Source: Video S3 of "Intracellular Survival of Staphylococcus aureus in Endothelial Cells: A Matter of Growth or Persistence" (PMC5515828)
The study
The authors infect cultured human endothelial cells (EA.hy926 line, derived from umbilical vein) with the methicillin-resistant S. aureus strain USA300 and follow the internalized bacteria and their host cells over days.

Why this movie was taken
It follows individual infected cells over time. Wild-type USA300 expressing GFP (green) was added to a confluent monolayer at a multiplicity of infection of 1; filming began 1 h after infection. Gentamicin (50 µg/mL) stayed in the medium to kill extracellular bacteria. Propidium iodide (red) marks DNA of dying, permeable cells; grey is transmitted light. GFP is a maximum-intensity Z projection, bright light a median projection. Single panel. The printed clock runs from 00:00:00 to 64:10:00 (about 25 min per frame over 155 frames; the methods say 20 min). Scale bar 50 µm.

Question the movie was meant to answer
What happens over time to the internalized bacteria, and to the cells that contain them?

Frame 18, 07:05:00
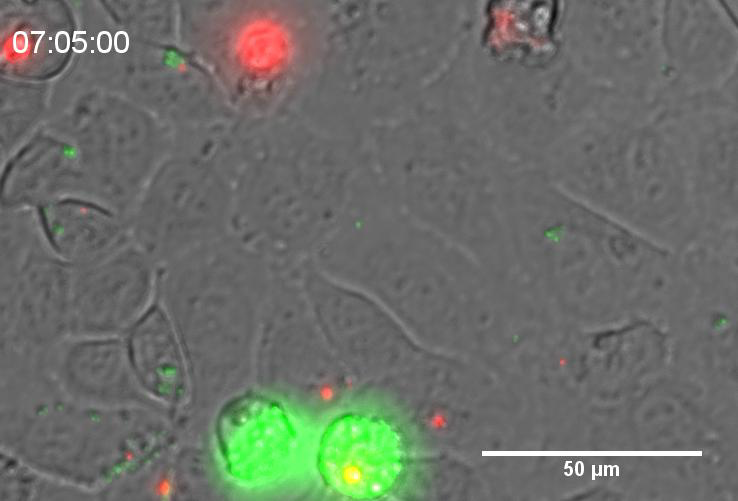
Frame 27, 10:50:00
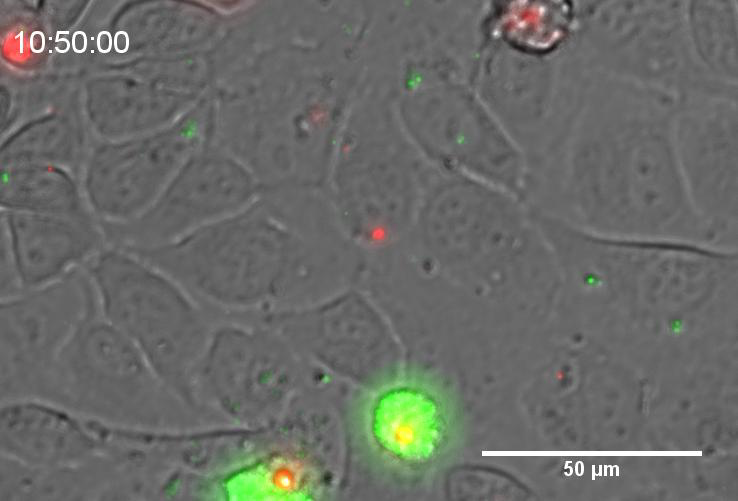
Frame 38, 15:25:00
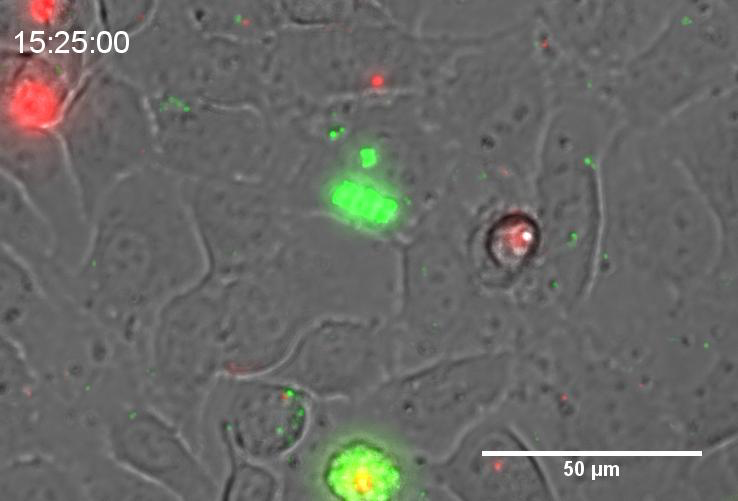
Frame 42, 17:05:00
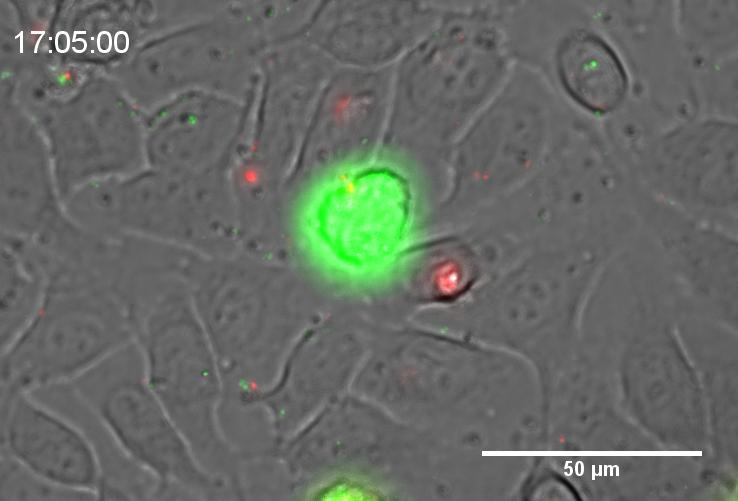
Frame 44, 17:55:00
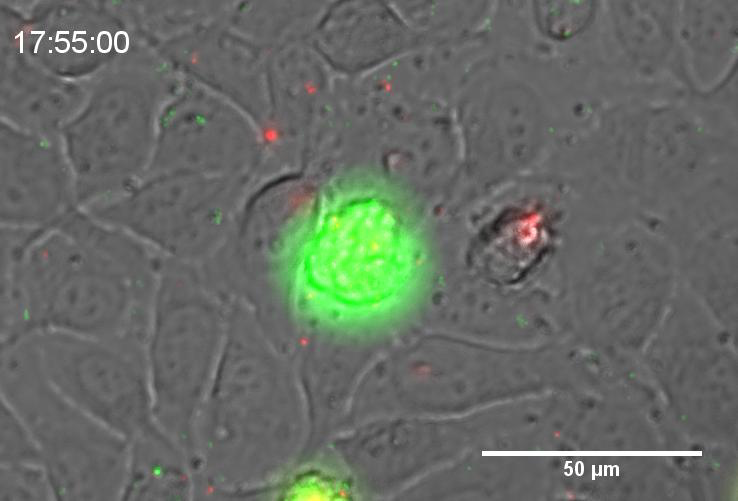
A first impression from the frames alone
Late, switch-like outgrowth from a small clump that had been quiet for hours. Seen: one of two small GFP clumps, probably in one moving host, stays about 1-3 µm until about 13:45. It is about 10 µm long by 14:35, 15-16 µm by 15:25, and fills a rounded host by 16:15-17:05. The first followed outgrowth came about ten hours earlier, and other clumps never expand. At 15:25 smaller foci in apparently the same cell stay small while their neighbour expands. Inference: the switch may act on single compartments or single bacteria, not the whole host cell, for example vacuole escape or exit from dormancy. Established: both cytosolic and vacuolar replication are reported for related strains. Weak point: the clump moves between sampled frames, so the track is probable, not certain.

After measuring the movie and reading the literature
Neighbouring bacteria in one cell diverge in growth
In one apparent human blood-vessel cell (the only host with two measurable groups), two small groups of Staphylococcus brightened slowly together for about three hours, then one sped up to doubling about every half hour and filled the cell while the other kept its slow pace.

The central claim rests on 1 of 1 host with two followable foci, and the test that would give its cause, a marker of vacuole escape, cannot be done on this movie.

Two small groups of GFP-labelled S. aureus lie on opposite sides of what appears to be one endothelial nucleus. Followed frame by frame, they cross the field with it, and spots where the small group should be lie inside the rounded outline filled by the other. There is no membrane marker, so two overlapping cells remain a small possibility. Fresh entry or release is not supported.

Both groups brighten in parallel at first, doubling in about 4 to 4.5 h from 9:10 to 12:05. Group A then rises, splits by 13:20, and doubles in about 29 min in frames 33-37, or 37 min over the whole rise. Group B keeps to 4.2 h. The change is not instantaneous: A's rise is uneven for about 1.5 h, and B shows one unexplained 1.5-fold jump earlier, so only the sustained slopes count. "Quiet for hours" becomes slow for the 3-4 h that can be seen, as A is outside the crop before frame 22. A third spot, probably shed by A, also grows fast, so only B stayed slow. The first host took off about 9 h earlier at a similar rate.

Late onset recurs in 2 of 2 companion hosts scored, at about 24 h and 13.5 h, but both then double in roughly 2 to 3 h as compact masses. The fast outgrowth therefore occurs in 2 of 4 hosts, both in this movie, and is not general.

If the host is shared, a control acting evenly on the whole cell cannot explain the divergence. That A escaped a vacuole is inference. It fits the speed, the splitting and published escape before replication. Against it, the source paper saw few bacteria in vacuoles, and I found no bright-field sign of vacuole loss. A bacterial state change or gentamicin acting on B is not excluded.

The source paper reports fates cell by cell, and its Figure 3A shows one late outgrowth; I found no rates or within-cell comparison in the passages read. The nearest opened study links late escape to late replication, and coexisting fast and slow bacteria in one cell are described for Salmonella (abstracts). What is left is one clean example in an endothelial host. Incidentally, Video 3 does not register to Video 1, whereas Videos 2 and 4 do.

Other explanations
1. Bacterial state change without change of compartment (exit from slow growth, agr or small-colony-type differences, gentamicin acting on B): about 22%. For: both foci start slow; intracellular persisters can resume growth; gentamicin is always present. Against: several foci of A grow fast together. The movie cannot separate this from the main explanation.
2. B is mainly dead or debris-associated bacteria: about 8%. For: B often sits beside a dark particle, and its slow brightening may not be division. Against: its signal rises 3- to 4-fold in frames 18-38.
3. A and B are in two overlapping cells: about 7%. For: no membrane marker. Against: common motion about one nucleus, and spots at B's place inside the rounded host at frame 39.
4. New entry or bacteria released by the first host: about 2%. Against: A is followed from frame 23; only the third spot at frame 34 is of unproven origin.
5. Imaging artefact: about 1%. Against: B in the same frames is steady; no repeated frames.

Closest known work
Nearest opened: PMC13600698 (passages). Entry route sets when S. aureus escapes its vesicle, and late escape delays replication and host death; routes run concurrently in one host population; includes endothelial HuLEC. Left as new here: one pair of foci in one apparent endothelial host, followed together, with one accelerating and one not; I saw no such pair in the passages read.
PMC8443034 (opened): escape, cytosolic replication and host rounding filmed live; no paired foci seen.
PMC9684519 (opened): includes EA.hy926 and USA300 time lapse; cytosolic isolates replicate, vacuolar ones poorly; compares isolates.
PMC8043190 (opened): USA300 in cytoplasm and in vesicles of EA.hy926 at 24 h; fixed images.
PMC8013776 (opened): replication in autophagosomes before escape.
PMC6299164 (opened): delayed replication of a subset in macrophages, in LAMP-1 compartments.
PMC7198484 (opened): reversible intracellular persisters.
PMC5632677, PMC3374820, PMC9765609 (abstracts only): fast cytosolic and slow or vacuolar bacteria coexist in one host cell for Salmonella and Pseudomonas. The phenomenon is thus known in other genera.

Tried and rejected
- Loss of a dark particle beside A as a sign of vacuole rupture: local darkness 34-41 before and 34-48 in frames 31-35 (excluding one small spot at 16 and 28-30 values for others), no clear drop; rejected.
- Tracing A before frame 22 in Video 1: does not register. A check returned nothing; a check matched at wrong scales and was discarded.
- Repeated or spliced frames: none. Gain change: excluded by B.
- "Other foci at 15:25 are quiet": rejected, one was growing.
- A general fast switch: not supported, 0 of 2 companion hosts. Video 4 does double once between frames 32 and 34 (18.9k to 39.9k) before slowing, which could be a merger.
- Not run: membrane-based proof of one host, and a sensitivity scan of the aperture.

